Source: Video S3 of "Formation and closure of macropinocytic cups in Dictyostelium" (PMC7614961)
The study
The authors use lattice light-sheet microscopy and 3D image analysis to follow macropinocytosis, the uptake of medium into micron-sized vesicles, in living Dictyostelium amoebae.

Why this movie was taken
It is part of the basic description of macropinocytic cups in axenic Ax2 cells in simple medium, with no drug or mutation under test. It appears to be a cropped, split-channel view of the cell in Figure 1. Top panel: F-actin (lifeAct reporter, magenta). Middle: PIP3 (PkgE-PH-GFP, green), a membrane lipid reporter that marks macropinocytic cups and early macropinosomes. Bottom: merge. Images are maximum intensity projections of 3D volumes, so structures at different depths can overlap. For this cell, volumes were taken every 1.7 s. The printed clock reads 0 s in the first frame and 152 s in the last; there are more frames than that span needs at 1.7 s, so the file may join more than one sequence and the clock may restart. No scale bar is visible in the frames shown. The file has no descriptive caption, so the match to Figure 1 is inferred.

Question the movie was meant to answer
How do the PIP3-marked membrane and the F-actin around it change in shape, position and brightness over time?

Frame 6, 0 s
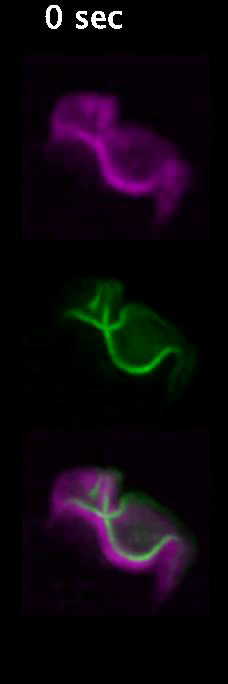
This Dictyostelium amoeba feeds by drinking: Ax2 cells raise cup-shaped ruffles from the plasma membrane, close them, and take in medium as macropinosomes. In other work, each cup forms around a plasma membrane patch rich in PIP3 and active Ras, made by PI3-kinases. Actin polymerisation, driven largely by SCAR/WAVE and Arp2/3 at the patch edge, pushes up the walls, while actin beneath the patch probably supports the base. The opening title calls this sequence "Lip closure": in that mode the rim turns inwards, the mouth closes, and most of the PIP3 domain is taken in [PMC7616836].

The cell already has a large, well-developed cup. PkgE-PH-GFP traces a continuous, deeply curved PIP3 membrane, and lifeAct shows a thicker F-actin band against its cytoplasmic face, strongest around the base. The dark region beyond that band is probably cell body, so actin is concentrated at the feeding surface. Fainter PIP3 and F-actin signal across the hollow probably comes from the near and far walls projected together, so I can't tell whether the mouth is open. Beside the cup, an F-actin-rich lobe carries several PIP3-lined folds that meet the large cup at a junction. These could be a neighbouring cup, or ruffles subdividing one broad PIP3 domain.

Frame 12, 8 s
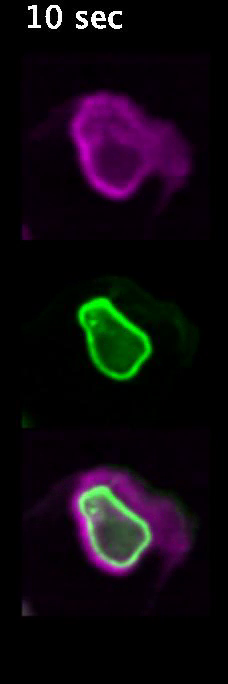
The cell has probably just closed its cup into a macropinosome. Over the first 7 s, the PIP3-lined side arm swings up into a wall and the ridge at the junction shrinks, so the folds I flagged earlier were probably subdivisions of one PIP3 domain rather than a separate cup. By 7 s PIP3 membrane is curling in at the opposite rim. One volume later, at 8 s, PkgE-PH-GFP forms an unbroken outline: slow reshaping, then an abrupt join within about 2 s. Membrane fusion itself can't be seen here.

F-actin now surrounds the compartment, including the new roof, consistent with actin-rich walls converging over the mouth. By 10 s PIP3 brightens around the compartment, most at the end formed by the side arm, while the membrane left outside fades. Sealing may trap PIP3 and let PI3-kinase outpace its removal, as suggested by PIP3 spikes at closure in macrophages; reporter redistribution or overlapping membrane could contribute. The bright spot inside may be a remnant of the ridge.

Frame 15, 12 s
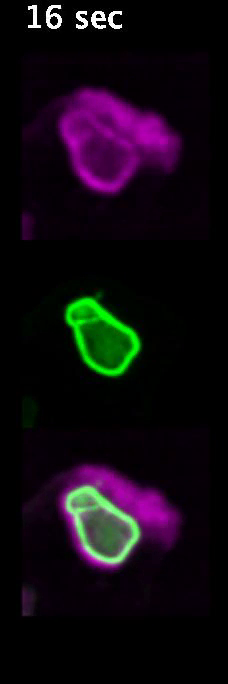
The newly closed macropinosome keeps its PIP3 while the plasma membrane outside loses it. By 14 s on the movie's clock, PkgE-PH-GFP on the outer ruffle is almost gone, yet the compartment's outline stays unbroken and bright. This supports sealing: separated membranes cannot exchange lipid, so phosphatases such as PTEN could clear the outer PIP3 independently. Reporter moving to the brighter membrane could add to the contrast. A small PIP3-positive stub persists on the roof, possibly a remnant of the closure seam.

Inside, the bright spot extends from one wall and by 16 s spans the neck, partly dividing the small lobe from the main chamber. It now looks like the start of this partition, though a narrowing neck or touching vesicles could project the same way.

F-actin still coats the macropinosome, but a dim gap now separates its thin roof layer from the outer ruffle. There, F-actin condenses and brightens as a trailing projection withdraws, probably ruffle collapse, perhaps with new polymerisation despite little PIP3.

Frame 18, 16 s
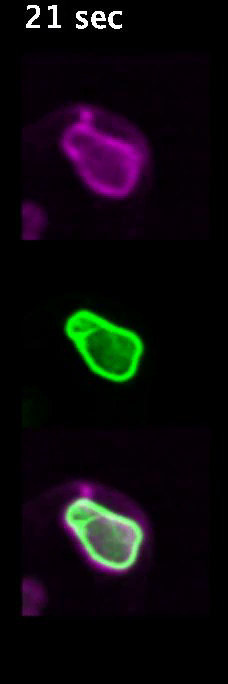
The cell is dismantling its leftover ruffle and returning to a smooth cortex, while the macropinosome keeps its own F-actin coat. Between 16 and 21 s on the movie's clock, the bright outer F-actin mass flattens and fades to a thin, rounded rim. Having lost PIP3 first, the ruffle probably no longer recruits enough SCAR/WAVE and Arp2/3 activity to match filament turnover; new polymerisation there, which I suggested earlier, now looks minor. F-actin on the vesicle's roof instead strengthens, making its coat more even, perhaps because retained PIP3 still supports assembly.

The PIP3-positive stub on the roof disappears by 21 s, and a short F-actin bridge stands out at the same place, joining vesicle to cortex. This fits a remnant of the closure site, though whether it contains a membrane connection is unresolved.

The internal partition persists and thickens into a wedge where it meets one wall, so it is more than a passing overlap, but complete division remains unproven.

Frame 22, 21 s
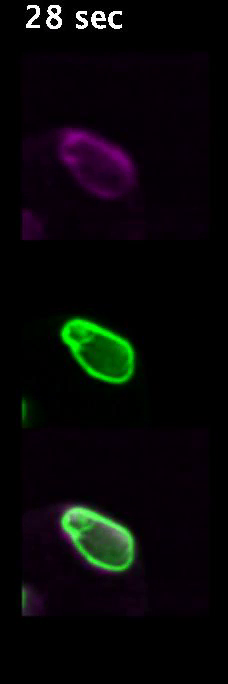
The macropinosome is shedding its F-actin coat while keeping its PIP3. Between 21 and 28 s on the movie's clock, lifeAct along the outline falls by nearly half, most on its cytoplasm-facing side, while PkgE-PH-GFP stays unbroken and falls by less than a tenth. I suggested that retained PIP3 might sustain the coat; this now looks insufficient. Probably upstream activators such as active Ras or Rac, or SCAR/WAVE, decline first, letting filament disassembly win. Bleaching can't explain the loss: in the whole-cell view of these same volumes (Video S2), lifeAct on the cell's other cups stays bright.

As the coat thins, the vesicle loses its corners and roof dent and becomes a smoother ovoid, as expected if actin had been holding it in shape. Its projected area also falls by about an eighth, from early fluid loss or turning. The cortex and vesicle roof draw together, shortening the F-actin bridge until it merges into a fading cap by 26 s.

From 23 s the internal partition shows a free tip short of the roof, so it is probably an incomplete fold, not a finished division.

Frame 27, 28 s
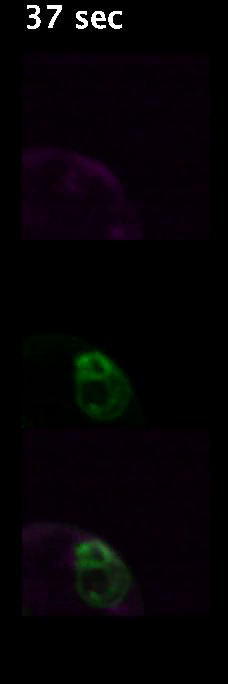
The macropinosome is now losing PIP3 as well, several seconds after its F-actin began to go. Between 28 and 37 s on the movie's clock, the remaining lifeAct coat vanishes by about 34 s, leaving mainly the cortical rim. PkgE-PH-GFP dims from about 30 s and is weak all round by 37 s. A faint reporter haze appears in the cell body, suggesting release to the cytosol, and a separate PIP3 patch is still bright at 32 s, so bleaching is unlikely. In other work, PI(3,4)P2, made by dephosphorylating PIP3, rises quickly on macropinosomes after closure [PMC7616836]; a 5-phosphatase such as Dd5P4 is probably doing this here.

The smooth ovoid was short-lived: the membrane turns angular at 34 s, folds inward at 35 s and is more compact by 37 s. Without its coat it may be crumpling as fluid leaves, though rotation could also shorten the projection. Two lumens now appear, with a band between them, so the incomplete fold may have become a division, or deep folds may be overlapping.

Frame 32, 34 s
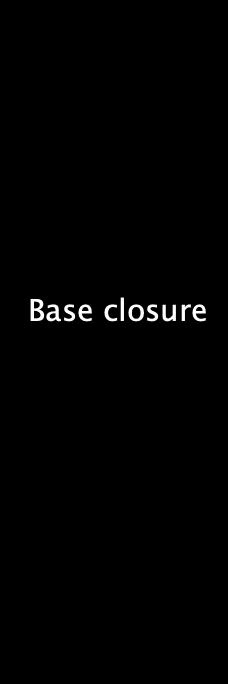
The macropinosome is moving away from the cortex and crumpling as its PIP3 fades further. At 37 s on the movie's clock it abuts the cell edge; by 39 s a gap has opened, and by 42-44 s the vesicle lies deeper and is partly cropped. The cell edge retreats much less, so most of this is movement within the cell. With the F-actin bridge gone, the vesicle is probably free to be carried inward, perhaps on microtubules.

PkgE-PH-GFP changes from a weak outline to uneven streaks and spots, as the clear lumens shrink and break up. Membrane folding on itself as fluid leaves would explain this better than PIP3 loss alone. Whether the vesicle divided remains unresolved.

Faint lifeAct patches appear beside the vesicle from 41 s, but they don't form a new coat and may lie at other depths.

The "Base closure" title now ends this sequence, so the movie sets the lip closure just seen against the second way a cup can seal.

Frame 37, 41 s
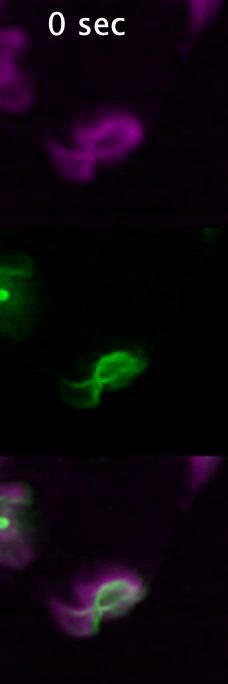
The movie restarts its clock at 0 s on another cup of the same cell. The whole-cell view (Video S2) shows this cup and the lip-closing one open together on opposite sides of one cell, and this clock starts about 3 s before the first sequence did. PkgE-PH-GFP outlines a rounded pocket whose walls converge at a narrow junction, where PIP3 membrane continues as two weaker arms around a second lobe. LifeAct forms a broader layer around the pocket and fills much of that lobe, as expected if one PIP3 domain and its actin scaffold have been thrown into folds. The lobe could be an adjoining cup or a ruffle, and the projection can't show whether the pocket is still open.

The authors propose that base closure happens when membrane stretches and delaminates from its actin support deep in the cup, rather than lips being pushed together by inward actin polymerisation. Here F-actin still follows most of the pocket, so no such detachment is evident yet. Beside another of the cell's ruffles lies a compact PIP3-rich spot, a small macropinosome that already has little F-actin of its own.

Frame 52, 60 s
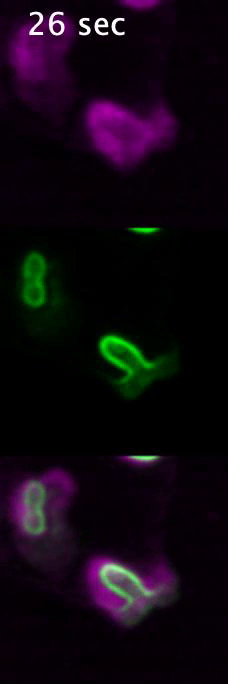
The cell is turning its broad, folded PIP3 domain into a deep, narrow pocket, possibly the compartment that base closure will seal off. On the movie's clock, overlapping PIP3 folds at 8 s become a rounded dome by 17 s, then a hairpin at 21 s. By 26 s its walls run nearly parallel and approach each other at a narrow neck, beyond which fainter PIP3 arms reach toward the remaining ruffles. Reporter is brightest around the pocket's blind end, but a complete seal isn't clear. Part of the change could be rotation bringing the pocket side-on.

F-actin still lines the pocket and fills the outer ruffle, so delamination isn't evident. Narrowing deep inside, while ruffles persist outside, nevertheless suits the authors' model.

A second cup of this cell, lying at another depth, has probably closed: its broad, folded PIP3 domain at 14 s condenses by 19 s into a compact figure-eight with little PIP3 left outside. This is either one constricted macropinosome or two touching. The earlier bright spot has left the crop by 3 s and, in the whole-cell view, fades within about 5 s, as expected for an uncoated macropinosome losing the last of its PIP3.

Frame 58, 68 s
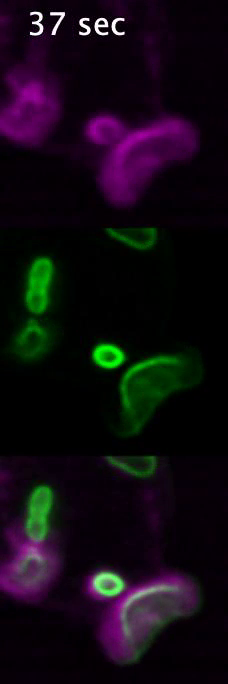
The cell has probably pinched off the deep pocket as a small macropinosome while keeping the rest of its cup. At 28 s on the movie's clock the pocket walls meet at the neck; one volume later, PkgE-PH-GFP shows a separate oval, and the two outer arms have joined into one smooth curve. The arms I described as leading to ruffles were therefore the cup's remaining walls. After the lip closure the outside membrane lost PIP3 and collapsed, but here the cup widens and keeps PIP3 and F-actin, so it could feed again. The same contrast between the two modes is reported in other work [PMC7616836].

F-actin stays around the pocket through the pinch, so no delamination is visible, though a brief local gap could be missed. Afterwards the vesicle moves away, its thick one-sided coat thins and its PIP3 brightens by 37 s, possibly because sealing traps lipid.

The figure-eight from the cell's second cup loses F-actin while its PIP3 brightens until about 35 s. Beside it, a PIP3 streak grows from 30 s into an actin-surrounded ring, probably a new cup.

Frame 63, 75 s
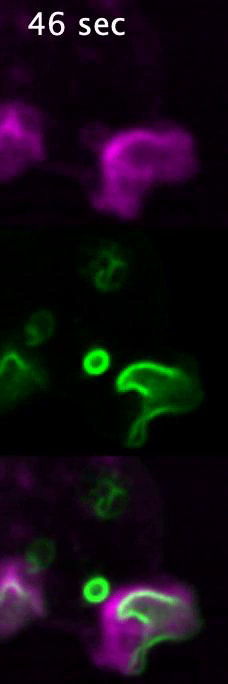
The small macropinosome has entered its uncoated, PIP3-positive stage: its lifeAct coat thins to a faint ring by 42 s on the movie's clock and is almost gone by 46 s, while PkgE-PH-GFP stays very bright. As in the lip-closed vesicle, actin loss precedes PIP3 loss.

The figure-eight is further along: it begins dimming at about 37 s, roughly 18 s after it condensed, has dimmed by about half by 41 s, and compacts by 46 s. At the edge of view a third, uncoated vesicle goes from smooth to crumpled by 42 s. This is the lip-closed macropinosome seen again: its folds match the earlier sequence's 39-42 s volume for volume, so one cell is running lip and base closures side by side. It is therefore not a new example of crumpling.

The retained cup is subdividing. A small internal fold appears by 41 s; then, between 44 and 46 s, its smooth wall kinks into a hooked pocket and a narrow hairpin, with F-actin-rich cytoplasm between them. Actin may be pushing in a ridge, perhaps preparing another base closure, though no seal is visible.

Faint cortical F-actin links the two ruffles, as expected for cups of one cell.

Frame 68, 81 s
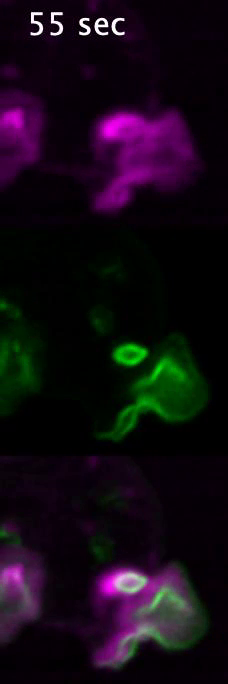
The cell has probably carried out a second base closure. From 46 to 50 s on the movie's clock, the hooked pocket's walls stay open toward the cup but draw closer; by 51 s PkgE-PH-GFP shows a separate, lens-shaped vesicle, its pointed end facing the cup as if marking the pinch. Again the remaining cup keeps PIP3 and F-actin, its wall now peaked where the pocket left.

LifeAct condenses into a bright cap at the vesicle's blind, cytoplasm-facing end, with no comparable accumulation at the pinched end. This gives little support for my suggested pushing ridge and suits the authors' model better, though projection could hide a thin actin layer or a detachment.

The earlier small macropinosome moves inward and loses most of its PIP3 within about 5 s, starting about 20 s after it pinched off. The large first macropinosome dimmed after a similar delay, so lipid removal probably follows a timed maturation step largely independent of closure type. The hairpin remains attached to the cup, narrow and twisted.

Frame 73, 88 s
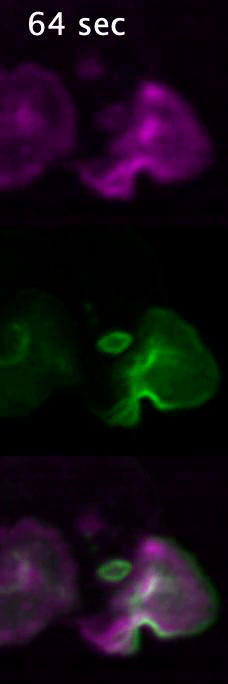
The second base-closed macropinosome is losing its actin and then beginning to lose PIP3, while the parent cup stays active and spreads. From 55 to 64 s on the movie's clock, the bright lifeAct cap at the vesicle's blind end shrinks and the whole coat fades to a trace. PkgE-PH-GFP stays intense until about 60 s, then dims clearly by 64 s, as the smooth, lens-shaped vesicle moves away from the cup. The order, actin before PIP3, holds for this vesicle too, but the PIP3 decline starts about 13 s after the pinch rather than 20 s, so my "timed step" looks more variable than I suggested.

The cup's ruffle widens and extends, with F-actin concentrating at its tip and along the wall near the pinch site. PIP3 still lines it, so assembly is probably continuing there. The hairpin broadens from a twisted loop into an actin-rich fan, still attached: it seems to be unfolding as a ruffle rather than sealing, though rotation could contribute.

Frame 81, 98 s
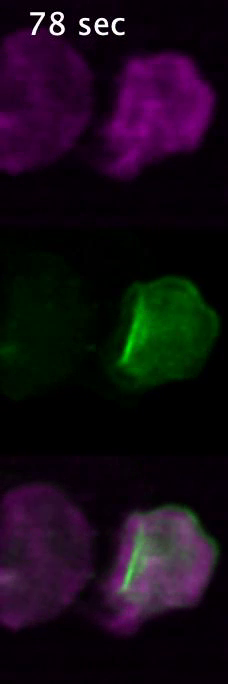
The cup is reorganising its feeding surface after two base closures, without an obvious third. Between 64 and 73 s on the movie's clock, the hairpin fan shortens and loses PIP3, and the notch beside it flattens; by 78 s only an F-actin-rich stub remains. This supports unfolding and withdrawal rather than sealing. Meanwhile the main ruffle broadens into a lobed sheet still lined by PIP3 and F-actin. The cell's other ruffle in view also spreads into a wide sheet, but with much weaker PIP3.

At the main ruffle's cell-body side, patchy PIP3 membrane gathers into a band by 73 s, then becomes a thin, straight, very bright line by 76-78 s. This is probably the cup base pulled taut, or two walls pressed together; turning edge-on would also brighten it. From 75 s lifeAct forms a broader band just behind the line, on its cytoplasmic side. That offset is what ordinary actin backing beneath the cup base would give, so it is not evidence of delamination.

The second base-closed vesicle rounds up, dims sharply and is nearly gone by 71 s, about 20 s after pinching, so near-complete PIP3 loss takes only 7 s.

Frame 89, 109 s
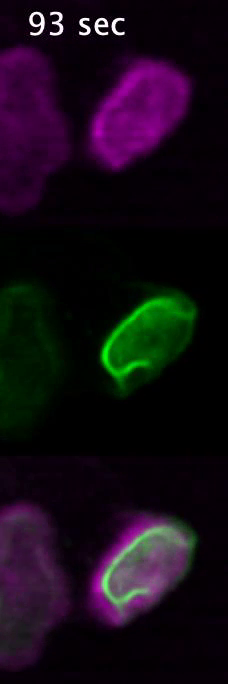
The cell is probably rebuilding its cup into a deep bowl, with PIP3 membrane and F-actin arranged as two adjacent layers. The straight base line gains curved ends between 80 and 84 s on the movie's clock, then PkgE-PH-GFP traces a continuous bend around the base and up one wall. It was therefore more likely a single curved membrane seen edge-on than two walls pressed together.

LifeAct thickens and brightens as a band along the membrane's cytoplasmic face, continuing around the bend, so actin backs the base as the bowl deepens.

Meanwhile the F-actin stub is drawn in and the broad ruffle narrows into a compact oval. This may be its walls rising and converging, though rotation could produce the same outline. From 87 s, PIP3 membrane at one end begins turning inward, and by 91-93 s it forms a distinct hook with a free tip inside the projected cup. This could be an infolding lip or a new subdivision. The far side remains diffuse, so closure isn't established.

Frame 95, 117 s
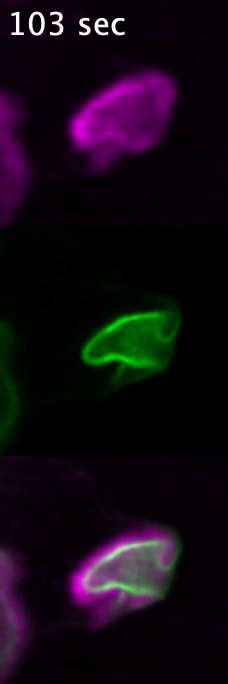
The cup is probably folding its wall inward to deepen the compartment, and its mouth may now be narrowing from two sides. From 93 to 98 s on the movie's clock, the hook marked by PkgE-PH-GFP lengthens from a short, free-tipped curl into a wall spanning much of the cup's underside. That favours an infolding lip or ridge over a small side pocket. From about 98 s, a second PIP3 fold curls inward at the opposite end and is distinct by 102-103 s. The far side remains diffuse, so a seal isn't established.

A weaker PIP3 stem stays attached outside the new wall, but its junction shifts from the blind end toward the middle as that end becomes a rounded, narrower pocket. It is probably ruffle membrane left outside the infolding, and its F-actin dims by 103 s. LifeAct instead intensifies around the blind end, recalling the cap on the second base-closed vesicle. Actin may be bracing or pushing here, although rotation could concentrate the projected signal.

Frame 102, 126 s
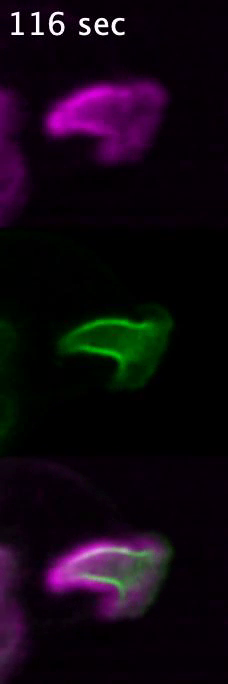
The cup has opened into a flared bowl instead of sealing its mouth, and now keeps a deep, tapered pocket pointing into the cell body. Between 103 and 107 s on the movie's clock, the inward curl at the mouth disappears. From 107 to 110 s, the lower wall beyond its junction with the stem fades as well, so my reading of a mouth narrowing from two sides did not hold up.

The junction meanwhile moves mouthward, and by 114-116 s PkgE-PH-GFP traces the lower wall bending smoothly into the stem. The stem is therefore probably the cup's continuing wall, not leftover ruffle. Unfolding explains this well, though rotation could contribute.

F-actin stays thick around the blind end, where PIP3 weakens, while the outer ruffle remains diffuse. This resembles the pockets that preceded base closure, but the walls remain well apart at the bend. A faint PIP3 line between them at 112-114 s is probably a projected rim or fold, not a seal.

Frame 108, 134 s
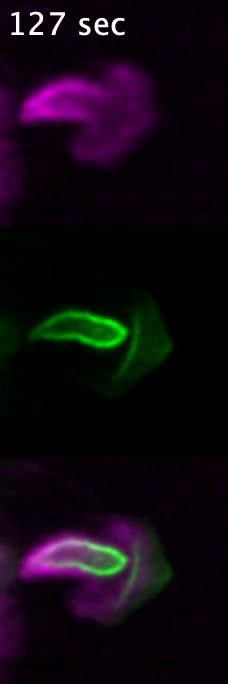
The cell has probably completed a third base closure, sealing the deep pocket while the flared cup stays outside it. From 116 to 121 s on the movie's clock, the pocket walls change little while the ruffle's F-actin lobes spread on both sides of the neck. At 123 s the PIP3 walls form sharp corners there, still well apart. One volume later, PkgE-PH-GFP rounds off the pocket's mouthward end, and a separate PIP3 arc spans the retained cup. By 127 s a gap separates them.

So wide a neck resolving within about 2 s suggests membrane snapping together rather than steady constriction. LifeAct is strongest at the vesicle's blind end and weak around the newly sealed end, where PIP3 is brightest. This is the best support yet for the authors' model, in which membrane lacking firm actin support deep in the cup stretches, meets and fuses. Delamination and fusion themselves remain unseen, and a thin actin layer could be missed.

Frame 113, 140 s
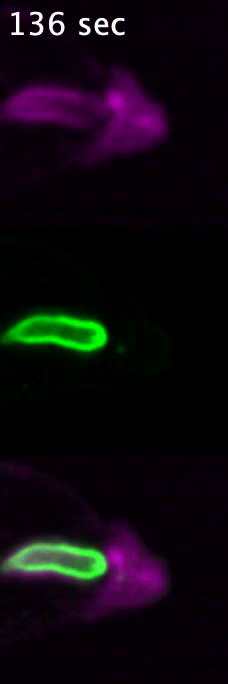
The newly sealed macropinosome concentrates PIP3 while the leftover cup loses it, so this third base closure ends differently from the first two. From 127 to 136 s on the movie's clock, PkgE-PH-GFP brightens around the whole vesicle, most at the sealed end but also along its previously weak tapered part, as expected if trapped lipid spreads through a closed membrane. The PIP3 arc across the cup fades from about 130 s and is essentially gone by 134-136 s. Too little active membrane may have remained to sustain the Ras-PI3-kinase patch. But in the whole-cell view the cell's other two cups lose their plasma membrane PIP3 at about the same time, one of them also just after sealing a vesicle. A cell-wide fall in Ras or PI3-kinase activity, or reporter drawn onto the new vesicles, could therefore be the cause.

The vesicle's F-actin cap dims into a thinner, more even coat as it moves inward. LifeAct persists in the outer ruffle, which compacts with bright foci by 134-136 s, recalling the early collapse after the lip closure.

A tiny PIP3 spot beside the sealed end at 130 s, separate by 132 s, may be a membrane remnant from scission.

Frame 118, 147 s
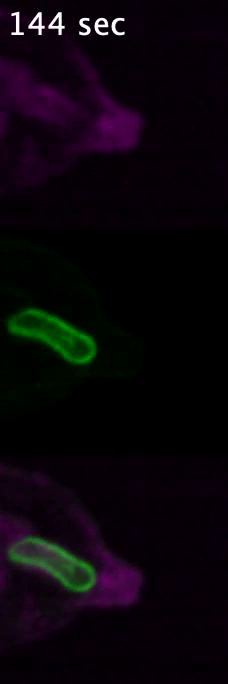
The third base-closed macropinosome is now losing PIP3 while its actin coat is still coming off. Over half of the coat signal is still there when PIP3 starts to fall, much as in the lip-closed and second base-closed vesicles; only the first base-closed vesicle was almost bare by then. PkgE-PH-GFP dims evenly around the whole outline from about 139 s on the movie's clock, roughly 15 s after sealing, and is down by half at 144 s. A faint haze outlining the cell body at 143-144 s suggests reporter is being released to the cytosol, as expected if phosphatases are consuming PIP3. The lifeAct coat weakens over the same seconds to a diffuse trace. The vesicle's tapered end looks blunt by 144 s, as if the membrane is relaxing without its cap, though rotation could contribute; the vesicle stays smooth and has not crumpled.

Outside, the PIP3-poor ruffle withdraws into a small stub as its F-actin foci fade, supporting collapse as after the lip closure. The tiny PIP3 spot drifts away from the vesicle and is almost gone by 141 s, so it is probably a short-lived separate vesicle or membrane fragment.

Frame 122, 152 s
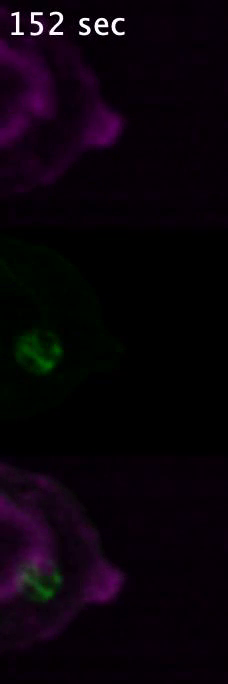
The third base-closed macropinosome now buckles and compacts as its PIP3 runs down, about 25 s after sealing and much like the lip-closed macropinosome after its closure. PkgE-PH-GFP still outlines a smooth, elongated vesicle at 144-146 s on the movie's clock. By 148 s the membrane bends sharply, with a band separating two lobes. At 150 s only a teardrop is left, and by 152 s a small, round body crossed by PIP3 streaks. With its actin coat mostly gone, the membrane probably folds on itself as fluid leaves. Turning end-on can't be the whole explanation: in the whole-cell view, the vesicle shrinks to about half its 144 s length both face-on and from the side, though it does gain some depth. The two lobes recombine in projection, so they don't establish division.

LifeAct gathers into an arc deeper in the cell, touching the vesicle's inner end by 150 s. It carries little PIP3, and the whole-cell view shows it as part of a curved band much longer than the vesicle. It is therefore a separate actin structure, possibly on the cell's flattened underside, rather than a new coat or active cup. The leftover ruffle persists as a PIP3-poor stub.

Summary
This amoeba drinks by shaping PIP3-rich plasma membrane, backed by F-actin, into cups that seal as macropinosomes. In the first, "Lip closure" sequence, folded walls join across the mouth at about 8 s. The membrane left outside loses PIP3 by 14 s, and its ruffle collapses by 21 s. The vesicle sheds its actin coat (21-34 s), loses PIP3 from about 30 s, then crumples and moves inward by 44 s.

The "Base closure" sequence shows another cup of the same cell, filmed at the same time: its clock starts about 3 s earlier, and the crumpling lip-closed macropinosome reappears at its edge. This cup probably pinches off deep pockets at about 30, 51 and 125 s. After the first two, it keeps its PIP3 and F-actin and re-forms folds and a bowl. After the third, it loses PIP3 by 134-136 s and its ruffle withdraws. The base-closed vesicles dim roughly 11-20 s after sealing, and the third buckles at 148-152 s.

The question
The movie answers this partly. Changes in shape and brightness are clear. PIP3 membrane goes from a folded cup (first sequence, 0 s) to a closed outline (8 s), then dims and crumples (37-44 s). F-actin backs the cup, persists through sealing, then starts to thin before PIP3 falls; the small bright vesicle with almost no actin at 46 s in the second sequence shows this best. Base closures appear at 28-30, 50-51 and 123-125 s, and vesicles then move inward.

Membrane fusion and actin delamination are not resolved. Projection hides depth, rotation mimics reshaping, and dimming mixes lipid loss with reporter redistribution. Bleaching is not the main cause, because other cups and vesicles of the same cell stay bright while each vesicle fades.

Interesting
1. One cell runs lip and base closures within about 20 s of each other, so closure mode is probably set in each cup, not by the state of the cell. This is well supported for one cell. The leftover cup survives two base closures but loses PIP3 after the third, as after the lip closure. A minimum patch size could explain that, but the cell's other cups lose PIP3 at about the same time, so a cell-wide fall in Ras or PI3-kinase activity fits as well. Low confidence in the cause. Measure leftover PIP3 area in 3D against survival, with an active Ras reporter across the whole cell.

2. Vesicles begin losing F-actin while PIP3 stays bright, so PIP3 alone probably doesn't maintain the coat. Moderate confidence: the order holds in all four followed vesicles, although in three of them roughly half the actin signal remains when PIP3 starts to fall. Image active Rac or SCAR/WAVE with PIP3, and compare Dd5P4 mutants: prolonged PIP3 should not prolong the coat.

3. In the second and third base closures, F-actin is strongest at the pocket's blind end and weak where it seals, and the third neck resolves within about 2 s. This suits membrane snapping together where actin support is poor. Moderate confidence in the pattern, low in the mechanism. Test with faster volumes, a PIP3-independent membrane marker and altered membrane tension.

